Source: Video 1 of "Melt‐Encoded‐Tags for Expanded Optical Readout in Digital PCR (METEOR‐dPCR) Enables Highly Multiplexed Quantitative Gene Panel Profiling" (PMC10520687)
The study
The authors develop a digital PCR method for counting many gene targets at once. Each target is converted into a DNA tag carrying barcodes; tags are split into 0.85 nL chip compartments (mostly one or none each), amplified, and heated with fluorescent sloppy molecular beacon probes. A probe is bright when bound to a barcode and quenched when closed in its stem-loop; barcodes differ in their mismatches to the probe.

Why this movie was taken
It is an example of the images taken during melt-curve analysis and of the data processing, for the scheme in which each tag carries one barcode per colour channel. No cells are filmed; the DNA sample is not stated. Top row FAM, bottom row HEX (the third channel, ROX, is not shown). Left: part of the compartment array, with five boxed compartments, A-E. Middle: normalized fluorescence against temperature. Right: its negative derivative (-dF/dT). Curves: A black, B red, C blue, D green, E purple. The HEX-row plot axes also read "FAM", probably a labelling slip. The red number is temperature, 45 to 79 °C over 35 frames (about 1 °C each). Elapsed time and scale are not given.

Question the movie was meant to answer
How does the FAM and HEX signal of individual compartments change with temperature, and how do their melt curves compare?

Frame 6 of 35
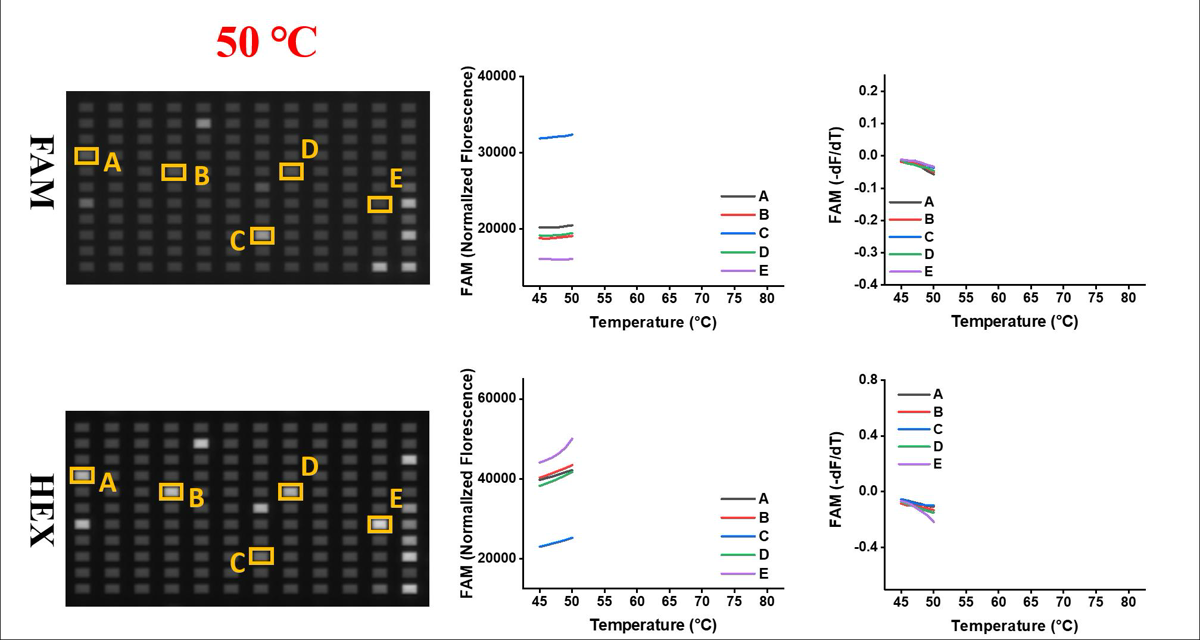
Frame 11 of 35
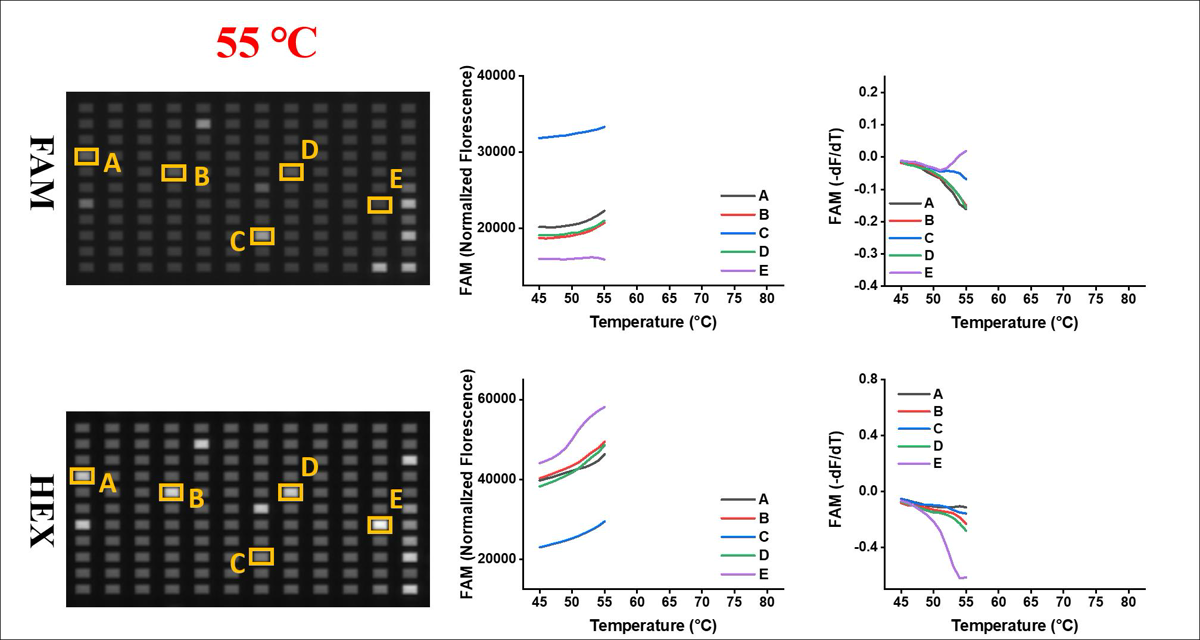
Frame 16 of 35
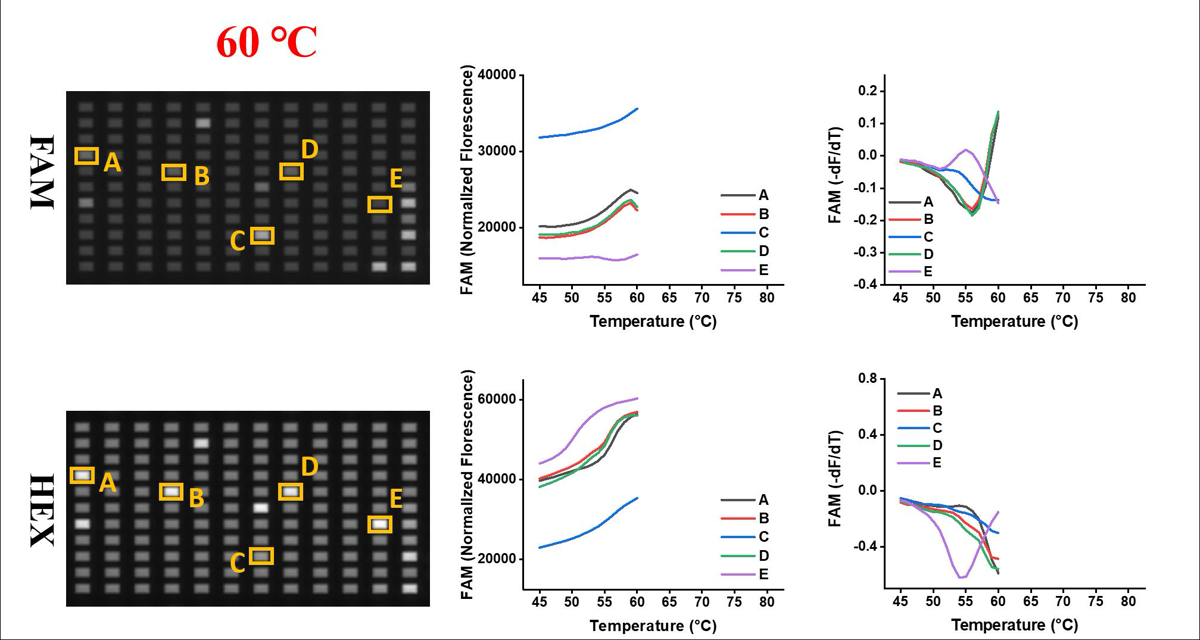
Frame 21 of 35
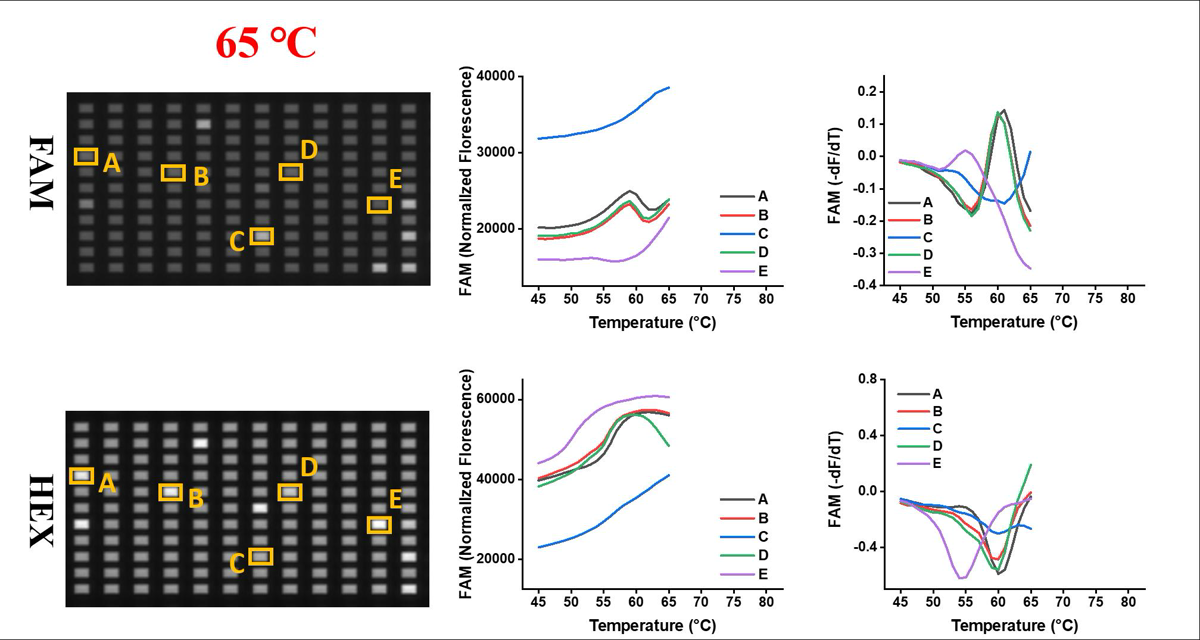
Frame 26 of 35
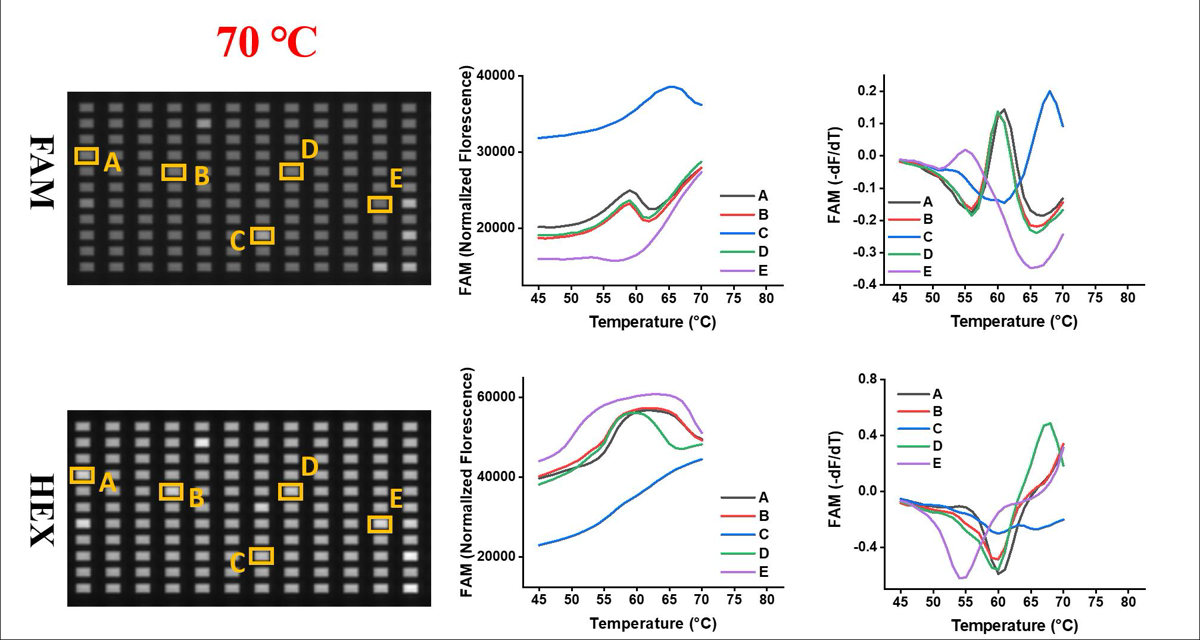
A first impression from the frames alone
HEX opening temperature follows the tag's FAM behaviour, not its HEX barcode stability. Seen: A, B and D share a FAM melt near 60 °C and all show a HEX rise steepest near 56 °C, although D's HEX barcode melts about 3 °C earlier than that of A and B. E has no clear FAM duplex and its HEX opens earliest, near 51 °C, yet melts last. C has the most stable FAM duplex and shows no obvious HEX step. If opening reflected HEX barcode affinity alone, D should differ from A and B. Inference: the two beacons may be coupled on one tag, either because both barcodes lie in one folded strand or because a neighbouring bound FAM beacon, its dye or its quencher suppresses HEX. In the plotted derivatives, the HEX troughs (about 55 °C in E, about 60 °C in A, B and D) lie almost on the FAM peaks (about 55 °C, 60-61 °C). If those HEX temperatures are the true ones, HEX would open just as FAM beacons leave. If barcodes influence each other, a pair's melt signature is not simply the sum of its parts. Only five compartments are plotted.

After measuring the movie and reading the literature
HEX probe brightens near neighbouring FAM probe's melt
On DNA tags carrying two fluorescent probes, the second (HEX) probe brightens at a temperature that goes with how firmly the first (FAM) probe holds, in 7 of 15 bright compartments where it could be read clearly, although the paper reads the two as separate codes; why this happens was not tested.

Each tag here should bind a FAM and a HEX beacon side by side, and the assay reads their melting temperatures as separate digits. The first reader noticed that HEX brightens, before melting, at a temperature that goes with the tag's FAM behaviour. The pixels bear that out. The cause has not been tested: that needs a melt without the FAM beacon.

I measured all 132 compartments in both channels. Fifteen are positive, and seven have a clear HEX rise; all seven follow the FAM type. On the frame labels, HEX rises fastest at 55.7-56.2 °C in A, B and D, although D's HEX barcode melts more than 3 °C sooner. In E it rises at 50.1 °C and melts last. Three unboxed compartments agree. One (r3c12) shares E's FAM type but its HEX melts 12 °C lower, and it opens at 50.2 °C. Another (r6c7) repeats A and B. A third (r2c5), with FAM melting at 67.6 °C, opens at 62.2 °C. Two more agree weakly.

Not everything fits. One compartment (r7c1) opens at 56.3 °C with its main FAM melt at 67.8 °C, perhaps because it holds two tags. C and two others with stable FAM have no clear HEX melt, and their HEX rises do not follow the rule. Two have HEX that melts too early to show a step. Empties open broadly near 60 °C.

The movie is also inconsistent: HEX derivatives are displaced 3.6-3.8 °C above the derivatives of its own HEX curves, while FAM agrees. On the derivative axis, opening comes 0.9-2.3 °C before the FAM melt in all seven; on the frame labels, 4.5-6 °C before. Table S4 favours the derivative axis, using barcodes that I assigned. The ordering does not depend on this.

My inference is that a bound FAM beacon dims HEX, which recovers as FAM leaves. Bleed-through has the wrong size, and HEX-only tags in bulk lack a sharp step. But FAM-only tags open on their own, Fig 4B shows HEX curves without a deep trough, and the drawing puts HEX's quencher, not its dye, beside FAM. Folding of the strand remains possible.

The paper plots similar troughs in Fig S6 without comment. Its Table S4 shows HEX melting temperatures moving only 1-2 °C with FAM partner, so its codes stand. The nearest paper I opened uses neighbour-controlled fluorescence on purpose. What is new is an apparently unplanned, cross-colour case: useful for assay design, modest in reach.

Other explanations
1. Opening intrinsic to the HEX probe-barcode pair (about 10%). For: FAM-only tags have their own opening troughs at about 58-62 °C, FAM itself brightens before melting in A, B and D, and empties open broadly near 60 °C. Against: the two same-FAM comparisons and the similar-HEX comparison.

2. Folding of the tag strand set by the FAM barcode sequence, not by the bound beacon (about 15-20%). For: fits every ordering seen. Against: would have to track the FAM probe's melt by chance across three FAM types, one of them a single compartment. Not excluded; needs a melt without FAM beacon.

3. Spectral bleed or compensation (under 3%). E and r3c12 lose about 4 image units of FAM excess while HEX excess rises about 30 and 19; A loses about 20-27 FAM units for a HEX rise of about 15. The sizes run the wrong way.

4. ROX beacon as cause (about 5%). Not shown. Its published melts in the 60-code set are 66.6-78.6 °C, too high for unbinding at 54-60 °C.

5. Axis error creates the match. It could create the closeness in temperature, since the +3.7 °C shift is taken from the plots. It cannot create the ordering, which is within HEX frames. Without the shift, some HEX melts still fit other barcodes (r3c12 56.7 with H4; A 67.1 with H2), but D at 63.8 fits none in Table S4.

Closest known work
- PMC3541598 (opened), the nearest: Lights-On/Lights-Off probes on LATE-PCR single strands. Paired probes on one strand bind at their own temperatures (e.g. On at 60, Off at 55 °C), giving signals that rise and fall with temperature. Same: one probe's signal depends on binding of a neighbour. Differs: designed, one colour. What is left as new: an apparently unplanned case between two colour channels read as separate codes.
- PMC3084284 (opened for passages): multiplex self-quenched probe melting; no neighbour effect in the passages found.
- PMC10713575 (opened for passages): sloppy-beacon melt codes; none found.
- PMC4418795, PMC9712562, PMC6422326 (not opened; search openings only): nothing on such coupling there.
- The authors' earlier bacterial sloppy-beacon digital PCR paper (their ref. 14) was not found in the open set, so it may already discuss this.

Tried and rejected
- Subtracting empties as a model of free beacon over-subtracts once beacons are bound, so HEX rise times come from raw curves. The subtracted curves keep the same times in the 7 clear compartments.
- Bleed and compensation: rejected on size.
- First curve digitising was contaminated by legends; repeated with masks. FAM trace B stayed unreliable.
- Six apparent positives were letter labels (r4c2, r5c2, r5c5, r6c5, r9c6, r10c6) and were dropped.
- The first reader's use of C as support is dropped: it has little HEX signal and no clear HEX melt.
- A graded dimming of HEX by FAM stability appears only in compartments with low-melting or weak HEX, and not in those with high-melting HEX, so it is not claimed.

